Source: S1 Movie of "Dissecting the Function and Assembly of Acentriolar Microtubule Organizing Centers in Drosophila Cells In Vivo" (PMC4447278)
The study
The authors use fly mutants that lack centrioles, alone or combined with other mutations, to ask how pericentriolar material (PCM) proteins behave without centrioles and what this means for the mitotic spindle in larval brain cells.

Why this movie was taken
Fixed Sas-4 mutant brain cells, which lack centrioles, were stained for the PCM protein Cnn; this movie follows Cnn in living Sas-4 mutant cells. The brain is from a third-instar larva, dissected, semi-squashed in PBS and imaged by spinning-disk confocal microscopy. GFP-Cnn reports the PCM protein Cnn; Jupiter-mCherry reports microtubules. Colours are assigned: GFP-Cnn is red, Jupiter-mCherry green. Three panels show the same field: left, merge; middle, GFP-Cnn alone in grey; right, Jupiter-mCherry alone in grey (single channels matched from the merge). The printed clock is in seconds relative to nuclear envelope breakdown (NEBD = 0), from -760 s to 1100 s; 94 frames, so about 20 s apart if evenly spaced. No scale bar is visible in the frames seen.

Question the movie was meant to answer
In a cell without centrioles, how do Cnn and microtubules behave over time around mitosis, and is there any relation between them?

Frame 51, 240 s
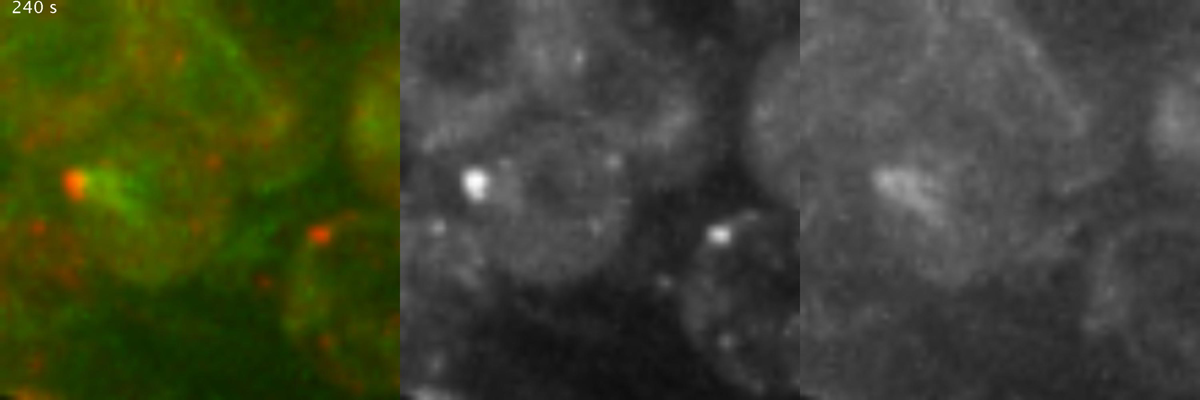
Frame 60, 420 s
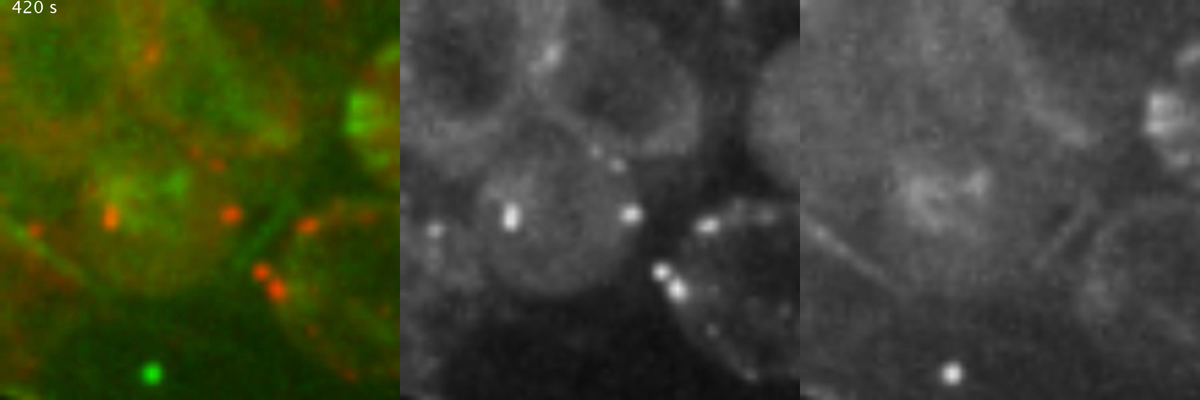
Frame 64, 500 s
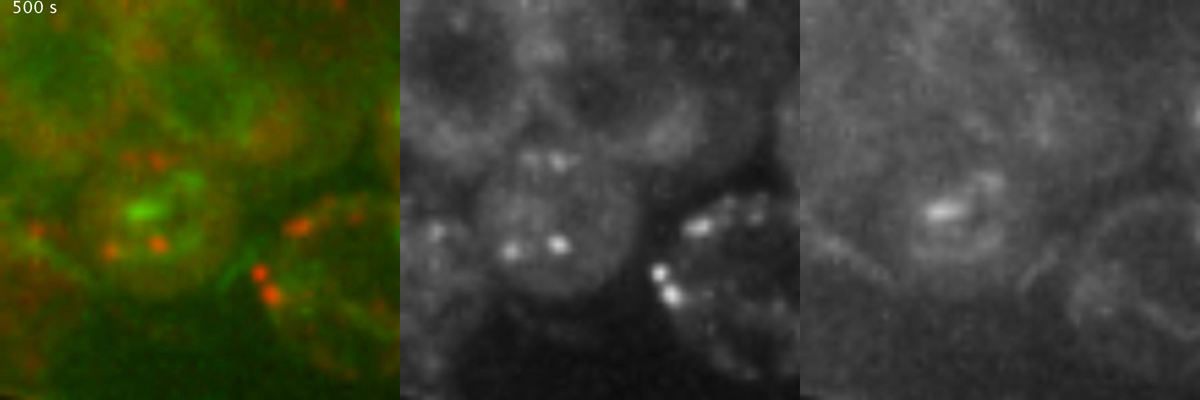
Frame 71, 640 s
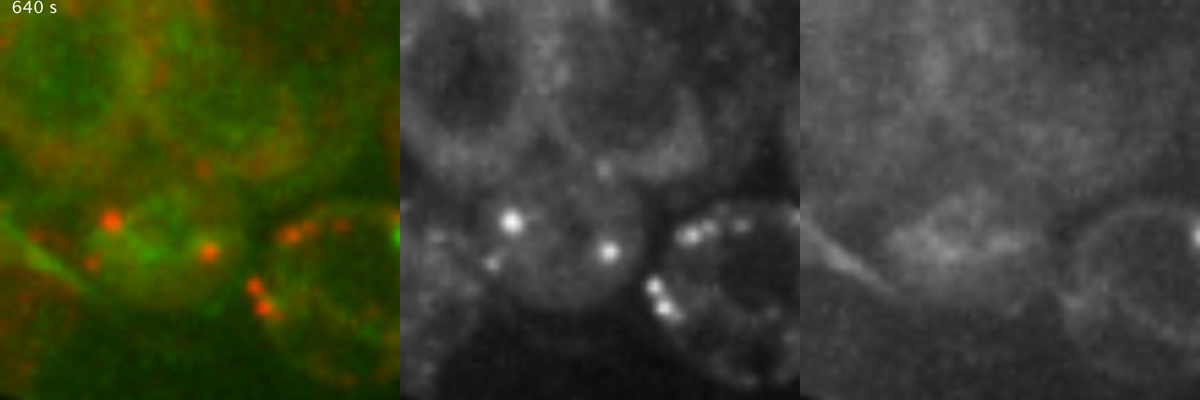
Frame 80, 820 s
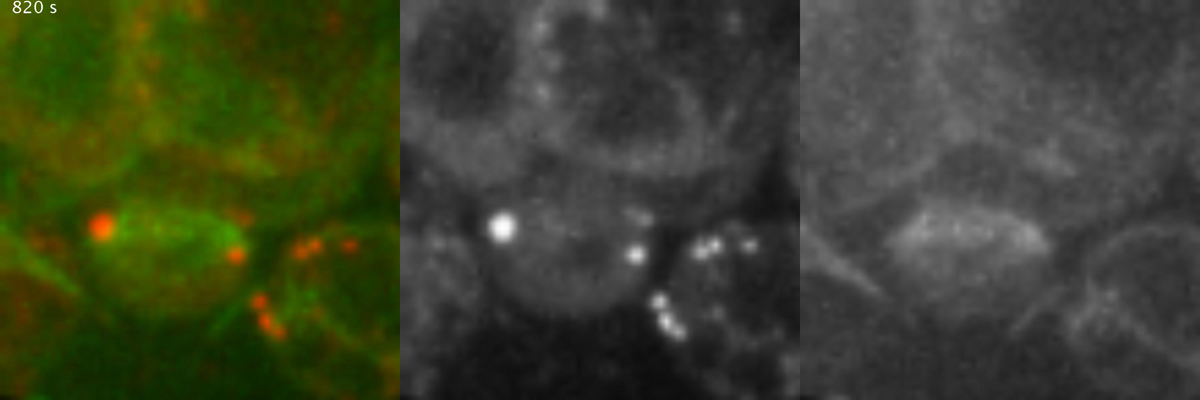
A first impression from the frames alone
A piece of the single Cnn assembly crosses the cell after NEBD and becomes the Cnn body of the new opposite pole. Seen: the elongated Cnn body (420 s) resolves into a bright focus by 460 s. A bright focus then lies further along the lower side at 500 s and at the opposite end of the array by 560 to 620 s, where the right pole later tapers. The other pole's Cnn comes from diffuse Cnn near the old site plus foci from the upper border. Inference: without centrioles, one scaffold may be partitioned to make a second pole after NEBD, a late and sloppy version of centrosome separation. This would link the one-sided array to the later bipolar spindle instead of the two being unrelated. Identity across 20 s gaps is not certain.

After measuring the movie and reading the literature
A centriole-free pole body may have crossed over
In the one fly brain cell filmed, a bright clump of the centrosome protein Cnn slides along the lower side and settles at one spindle pole, but the film cannot show that it is a piece of the clump first seen on the other side, and most of our automatic tracking settings (36 of 48) did not make that link.

The decisive test, asking whether marked Cnn from the first assembly reaches both poles, cannot be run on this film, and automatic tracking mostly goes against the proposed link: 12 of 48 settings connect the left-side body to the right pole, 36 do not. This is one event in one cell.

A cell without centrioles has no ready-made pair of bodies to mark its spindle poles. The first reader proposed that one Cnn assembly splits after nuclear envelope breakdown and sends a part across to build the second pole.

Something does move. From 480 s a compact Cnn body slides along the lower side, with nearly steady brightness and width, and stays at the right pole until at least 860 s. By eye it lies beside, then near the end of, a lower strip of microtubules; what moves it is untested.

The difficulty is the step before. A left-side body moves down between 420 and 460 s. At 480 s there are two foci, an equally bright one 28 px away and a dimmer one 9 px away. Trusting brightness gives a crossing; trusting distance leaves the old body behind and makes the traveller a newcomer. Newcomers occur: the left-pole body falls to a quarter of its brightness and returns within 80 s while the right pole stays steady, as expected if bodies leave the focal plane. No z-series is described.

Nor was there one assembly. Peripheral foci are present at breakdown, a second focus appears at the left site at 260 s without dimming the first, and an equally bright body was on the right at 380-420 s before vanishing. The foci circulate one way and microtubules turn the same way more weakly; the lower-left focus turns only 13 degrees while the traveller turns 65, so this is not rigid rotation.

Neither other movie has a Cnn marker, so repetition is 0 of 2 and untestable. Live asl cells make bipolar spindles without Cnn foci in the paper's Fig 3C, so a second pole does not need partition.

The paper reports dots clustering at poles; Fig 2A shows end states, not the path. Sharing of fragmented acentriolar PCM between poles, including by photoconversion, is established in mouse oocytes. What is left is a possible somatic fly example. I put the local link at about 0.5 and partition of one scaffold at about 0.2. Mobile bodies merging, separating and being captured by poles are enough.

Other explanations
1. Arrival from another depth beside the old site, or growth there: about 0.4. For: 36 of 48 link settings make it new or lose it; the left pole falls 43 -> 25 -> 10 -> 10 -> 42 at 640-720 s while the right stays 35-39; no z-series or projection is described. Against: the 460 s body would have to dim from 32 to 22 just as a flux-31 body appears.

2. Turning of spindle or cell contents carries foci round: contributes 0.4, sole cause about 0.1. For: Cnn polar shifts sum to about -129 degrees (frame pairs 58-59 to 66-67) and the microtubule axis goes 151 -> 224 degrees in the same sense over frames 56-63. With background removed, the microtubules still turn the same way, -21 degrees (-5 before removal). Against: between 480 and 600 s the traveller goes 264 -> 329 degrees about the cell centre (+65) while the lower-left focus goes 223 -> 236 (+13), so motion is not rigid.

3. The right-hand body of 380-440 s returns through depth: about 0.1. The new track enters from the left, against it.

4. One scaffold partitioned to two poles: about 0.2. Two foci follow one, but both poles may receive other foci, and several existed at NEBD.

5. Drift or display artefact: <0.05.

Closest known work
PMC4501430 (opened; Clift and Schuh 2015) is the nearest. Mouse oocyte acentriolar MTOCs are stretched by dynein, fragment further after NEBD through KIF11, are distributed to both poles and merge; photoconverted Cep192 shows most later MTOCs came from earlier ones. Same: post-NEBD separation and sharing of centriole-free PCM between poles, and the very test proposed here. Differs: meiotic oocyte, many MTOCs, volume imaging and perturbation. Left as new: only a possible, unproven instance in one somatic fly cell marked with Cnn.

PMC4447278 (source, opened): aMTOCs cluster at poles; no partition.

Not opened, search openings only: PMC5797964 (MTOCs sorted and clustered in oocytes), PMC6168266 (aMTOCs fragment, are sorted and clustered), PMC9910410 (de novo MTOCs join spindles in Drosophila ananassae embryos).

My searches found no equivalent in acentriolar somatic cells, limited to open-access titles and abstracts.

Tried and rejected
Drift and a whole-field focus jump at the ambiguous step: not seen. Rigid rotation as sole cause: rejected by unequal turning of two foci. A check's forward endpoints: withdrawn, index error. A check's time-shuffled null (0 of 5000 chains): not used, since shuffling destroys ordinary persistence and does not test the ambiguous step. Conservation of total Cnn: in-plane totals vary 22-67, so it cannot prove division. Left flux fell at 380 s as a flux-33 focus appeared on the right, 78 px from the nearest candidate: too far to link. My first estimate of 0.6-0.65 for the local link was lowered to 0.5 after a check.

